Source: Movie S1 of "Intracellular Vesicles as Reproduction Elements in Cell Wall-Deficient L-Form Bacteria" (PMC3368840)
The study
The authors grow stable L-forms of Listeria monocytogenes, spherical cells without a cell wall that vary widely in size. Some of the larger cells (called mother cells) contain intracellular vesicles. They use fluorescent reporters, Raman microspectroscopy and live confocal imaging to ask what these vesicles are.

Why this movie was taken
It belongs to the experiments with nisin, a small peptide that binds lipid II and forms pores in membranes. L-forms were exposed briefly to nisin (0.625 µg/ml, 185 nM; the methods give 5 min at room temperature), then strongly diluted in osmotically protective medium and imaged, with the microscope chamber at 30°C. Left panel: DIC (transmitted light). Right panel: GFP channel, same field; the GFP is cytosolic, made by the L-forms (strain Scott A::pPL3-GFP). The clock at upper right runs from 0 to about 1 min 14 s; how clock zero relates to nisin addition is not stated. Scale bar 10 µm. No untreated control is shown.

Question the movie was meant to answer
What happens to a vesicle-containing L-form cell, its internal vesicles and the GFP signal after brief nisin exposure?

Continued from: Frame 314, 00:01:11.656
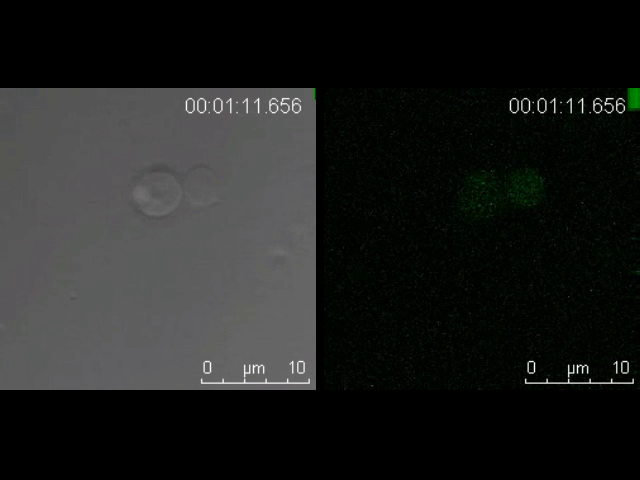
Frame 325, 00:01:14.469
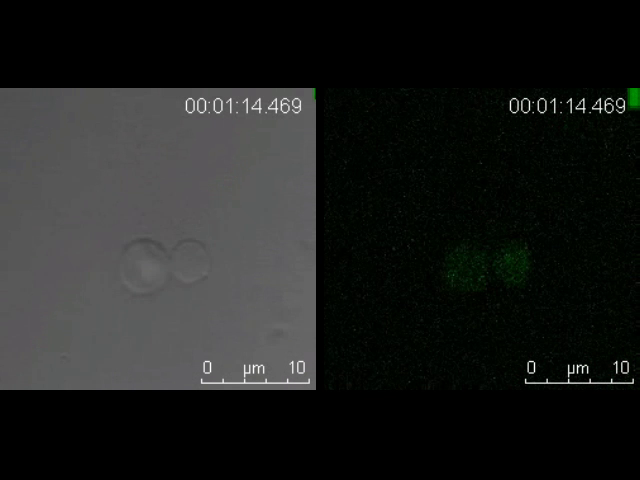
The two vesicles remain separate, protein-tight compartments more than 22 seconds after the mother cell lysed, each still filled with GFP. Their membranes now face the medium directly, but the nisin there has been strongly diluted, so survival shows they tolerate release, not that they resist nisin. Small size may help too: at equal pressure difference, a smaller sphere carries less membrane tension.

The pair is carried nearly 7 µm in 2.8 seconds, faster than before. Particles elsewhere move in broadly the same direction, so flow or stage movement is responsible. The vesicles stay in contact throughout, which strengthens the case for adhesion or a shared membrane remnant, and they do not fuse.

In DIC the smaller vesicle regains a complete outline, confirming its partial one was optical. The granule shifts toward the larger vesicle's centre and blurs, consistent with rolling, though movement inside the lumen remains possible. The third vesicle's fate stays unknown, and retained GFP does not establish viability.

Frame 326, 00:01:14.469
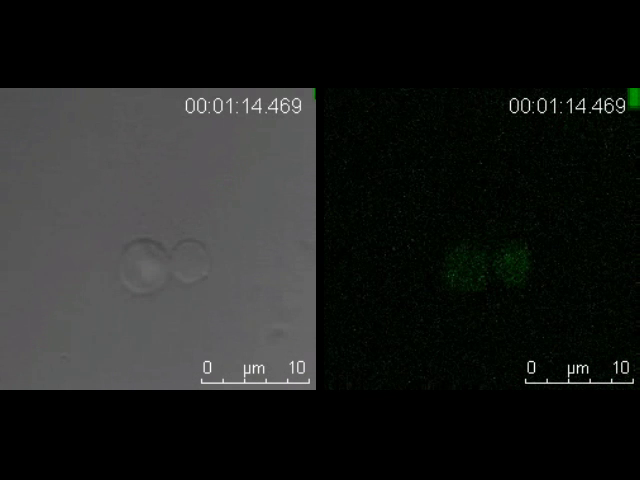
The two vesicles show no further change, because this is the same recorded moment again: the clock still reads 1 min 14.469 s, and the vesicles, their GFP and the neighbouring particles have not moved. The repeat adds nothing to their survival time, which stands at about 22 seconds after the mother cell lysed.

The state therefore stands: both vesicles are closed in DIC, touch without visible fusion and hold GFP well below the mother's former cytoplasmic level. Within the recorded time, the outer membrane failed abruptly while at least two inner membranes stayed tight to protein. That difference fits shielding of the vesicles by the mother's membrane and cytoplasm during the brief nisin exposure. It could equally reflect their smaller size or a different membrane composition, and without an untreated control even nisin's role in the lysis remains an inference.

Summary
A Listeria L-form has no peptidoglycan, so its plasma membrane alone confines the cytoplasm, and it depends on osmotically protective medium. This mother cell, about 8 µm across, carries at least three membrane-bound vesicles. Nisin is known to bind lipid II and form pores, but small-solute leakage would not show with this protein reporter.

From 0 to 49.172 s the outer membrane holds bright cytosolic GFP, without measurable swelling, while the largest vesicle stays GFP-poor. The cell slowly rolls: the largest and upper vesicles turn together by about 40° by 39 s. The two smaller vesicles gradually lose GFP contrast, almost completely by 28 s, probably because they leave the confocal plane. At 50.578 s the GFP disc softens and a faint haze appears on one side: a depth shift, a small early leak, or both.

By 51.984 s the mother has lysed, leaving a ragged GFP cloud around two closed vesicles. By 54.812 s the cloud has dispersed, and both vesicles show weak GFP filling their lumens. They stay closed and in contact until 1 min 14.469 s, at least 22 s after lysis. The third vesicle's fate is unknown.

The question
After brief nisin exposure, the mother cell ruptures abruptly and loses its cytosolic GFP, whereas at least two vesicles are released intact and retain a low level of GFP. The movie shows this sequence clearly for one cell: intact at 49.172 s, lysed at 51.984 s, vesicles closed and GFP-containing from 54.812 s to 1 min 14.469 s.

It answers only partly what the response means. Without an untreated control, nisin's role is inferred, and mechanical or light damage remains possible. Vesicle survival fits shielding from nisin inside the mother, but smaller size or membrane composition could also explain it. Retained GFP shows membranes tight to protein, not viable cells.

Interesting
The two vesicles hold only roughly 6% and 11% of the mother's displayed GFP level, and the smaller is brighter in every scan after lysis, by about 1.5 to 2.3 times. Much of the signal seen over them earlier was therefore out-of-focus cytoplasm. In Listeria L-forms, large primary vesicles lacked cytoplasmic reporter and DNA and seemed to contain extracellular fluid, whereas smaller vesicles inside them received cytoplasm and were viable (PMC5123018). These two fit the primary kind, with a little enclosed or leaked-in cytoplasm; that is a guess. Z-stacks, a DNA stain and photobleaching recovery in released vesicles could separate these options.

The largest vesicle keeps a diameter of about 4.5 µm when its surroundings change from cytoplasm to medium. Its lumen is probably near osmotic balance with both. I am moderately confident, given optical blur. Releasing vesicles into media of graded osmolarity, with and without nisin, would test this.

The vesicles stay in contact despite lysis and drift. Before lysis the largest lay against the mother's membrane, and afterwards a bright granule sits on it at that side, probably a membrane remnant. They may adhere or share a membrane bridge, and the outer contact might be a weak point. Persistent contact is clear; the rest is a guess. Membrane dye, faster three-dimensional imaging and gentle pulling would test it.

